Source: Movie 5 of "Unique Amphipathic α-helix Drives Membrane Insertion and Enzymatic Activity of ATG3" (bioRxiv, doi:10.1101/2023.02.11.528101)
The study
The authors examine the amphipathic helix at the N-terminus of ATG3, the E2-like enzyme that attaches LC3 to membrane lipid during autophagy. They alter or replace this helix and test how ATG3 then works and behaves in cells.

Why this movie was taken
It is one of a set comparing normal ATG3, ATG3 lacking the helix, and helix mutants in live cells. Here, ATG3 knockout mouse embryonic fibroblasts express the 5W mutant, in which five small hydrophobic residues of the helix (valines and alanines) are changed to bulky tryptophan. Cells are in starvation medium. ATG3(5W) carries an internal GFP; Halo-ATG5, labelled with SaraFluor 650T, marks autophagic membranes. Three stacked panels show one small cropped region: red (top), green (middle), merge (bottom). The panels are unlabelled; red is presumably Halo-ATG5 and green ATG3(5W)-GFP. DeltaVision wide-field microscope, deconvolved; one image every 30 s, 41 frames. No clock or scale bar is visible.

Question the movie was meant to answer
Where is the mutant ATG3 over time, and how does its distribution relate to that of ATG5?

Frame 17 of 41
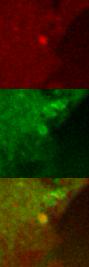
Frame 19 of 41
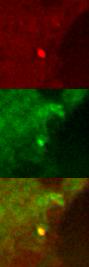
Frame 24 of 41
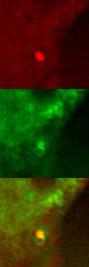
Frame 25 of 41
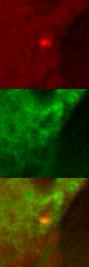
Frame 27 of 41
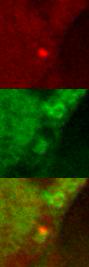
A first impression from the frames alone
ATG3(5W) and ATG5 segregate: from overlap to a mutant ring with ATG5 in one sector. Seen: ATG3(5W) is a compact core on ATG5 in frames 12-15. It forms a small ring roughly centred on a dim ATG5 spot in frames 17-18 and a bright core again in 19-24. From frame 26 to 39 it is mostly a dark-centred ring of similar size, with ATG5 compact at one edge. Established: ATG12-ATG5-ATG16L1 recruits ATG3, so a mutant that depended only on that recruitment should mirror ATG5. Inference: bulky tryptophans let ATG3 stay on adjoining membrane after leaving the E3-rich site. The mutant would then expose a cup, or a tethered organelle, that ATG5 does not outline. The ring may already have been present at frame 17, so this could be spatial sorting on an existing structure and not growth.

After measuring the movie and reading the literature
Mutant ATG3 marks a body beside ATG5
At one site in one starved cell, a stickier form of the autophagy enzyme ATG3 first overlaps a spot of its partner ATG5 and later also marks a small, sometimes hollow body beside it, while ATG5 stays at one edge.

The tests that would settle this, namely more 5W sites, a second focal plane, a membrane marker and ATG5-deficient cells, cannot be run on the deposited movies. What follows is one site in one cell.

ATG3 is recruited by the ATG12-ATG5-ATG16L1 complex and normally leaves quickly; the 5W mutant lingers. The question is whether it also marks membrane that ATG5 does not. At this site it probably does, but less strikingly than first described. Early, green ATG3(5W) is a compact spot on ATG5, with fitted centres 0.5 px apart in frames 12-15. In frames 26-39 the green body is displaced by a mean 3.3 px, about 0.35 µm; a second method gives 2.0 px against 0.8 early and 1.1-1.3 in 3W and wild-type movies. Absolute green beside ATG5 about doubles, from 29 to 55.

Several measurements weaken the claim. Finding more green than red beside ATG5 is not specific: it holds in 13 of 14 late frames but also in 15 of 15 early frames and in 107 of 111 control punctum-frames. The hollow centre is visible in several frames and beats a simulated filled disc in 6 of 13, all hand-centred; automatic hole tests were mostly negative. Frames 17-18 are not a ring and coincide with dimmer ATG5. A faint lobe is already present in frames 20 and 24, and the brightest late ATG3 usually still overlaps ATG5. So ATG3 is not seen to depart from ATG5, and growth is not shown.

Fixed channel misalignment is excluded by the early overlap, and motion between exposures is unlikely. Docking of an unrelated 5W-positive organelle is a serious rival: similar bodies lie nearby, 5W is broadly reticular in Fig. 3D, and the track jumps 14-15 px at three points. The cause, including any role of the tryptophans, is untested.

The paper already reports 5W on reticular, non-autophagic as well as autophagic membranes, persisting after ATG5; its published version, the nearest known work, adds trapped FIP200/WIPI2 intermediates. Fig. 6E appears to stop before the ring period. Wild-type super-resolution work shows autophagy machinery occupying less area than the surrounding ring. What remains new is the geometry at one site, ATG5 at the edge of an ATG3-positive body. That is a modest illustration of reported behaviour, worth checking in more 5W cells but not a finding by itself.

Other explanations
1. Chance or transient docking of an unrelated 5W-positive organelle against an unchanged ATG5 spot: about 30%. For: ATG5-poor ring-like 5W bodies nearby, reticular 5W in Fig. 3D, the clear ring starts after a positional jump. Against: association lasts about 14 frames (7 min), with lobe directions moderately clustered (concentration 0.71 late, 0.56 early), which is not decisive.
2. Focus or deconvolution making a ring: about 10%. For: red dims or broadens in 16-18, 25, 29, 32-33. Against: off-centre rings coexist with compact red in 28, 31, 37. For frames 17-18 this is preferred.
3. Motion between sequential exposures (0.4-0.6 s each): about 5%. Against: body below ATG5 in 13/14 late frames by fit; no correlation of offset with displacement (p > 0.35).
4. Fixed channel shift: excluded by the 0.5 px offset in frames 12-15.
5. ATG5 all round but hidden by display range: about 5%. Far-side red is 10% of peak, but peak red is clipped and faint ATG5 cannot be excluded.

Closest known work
NEAREST: PMC10289646 (opened, passages; published version of the source). Same mutant and movie: 5W on autophagic and non-autophagic membranes, delayed release, FIP200/WIPI2 trapped with 5W structures. Left as new: only the geometry at one site, an ATG3-positive, sometimes hollow body with ATG5 at one edge.
PMC4987534 (opened, passages): ATG13, which shares ATG16's space, occupies a smaller area inside the DFCP1/WIPI2 ring; WIPI2 rings unlinked to autophagosomes after COPI loss. Same: machinery smaller than a surrounding ring. Differs: no ATG3.
PMC9562894 (opened, parts): ~200 nm precursors and ~1 µm omegasomes; size-compatible, no ATG3.
PMC4358838 (opened, passages): ATG5 complex decorates phagophores and leaves on completion.
PMC7809043 and PMC10851258 (opened, passages): ATG3 membrane binding and catalysis; no ring found.
PMC10485044, PMC9750143: abstracts only.

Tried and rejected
Annulus against blob fit: blob usually won. Hole-filling depth: captured dark cytoplasm. Strict ring score: insensitive. Hole search against random cytoplasm: positive only in some frames. Unrotated averages and fitted-centre azimuthal profile: displaced body, no enclosed hole, several centres on the bright patch. Hand-picked centres with a simulated disc: 6/13; holes were refined to the darkest point, inflating hole distances (median 7.5 px), which are not used. Brightest-direction lobe with controls: showed that green-above-red alone is non-specific. Rejected: a ring at 17-18, growth of the ring, ATG3 leaving ATG5, fixed channel shift. No duplicated frames.

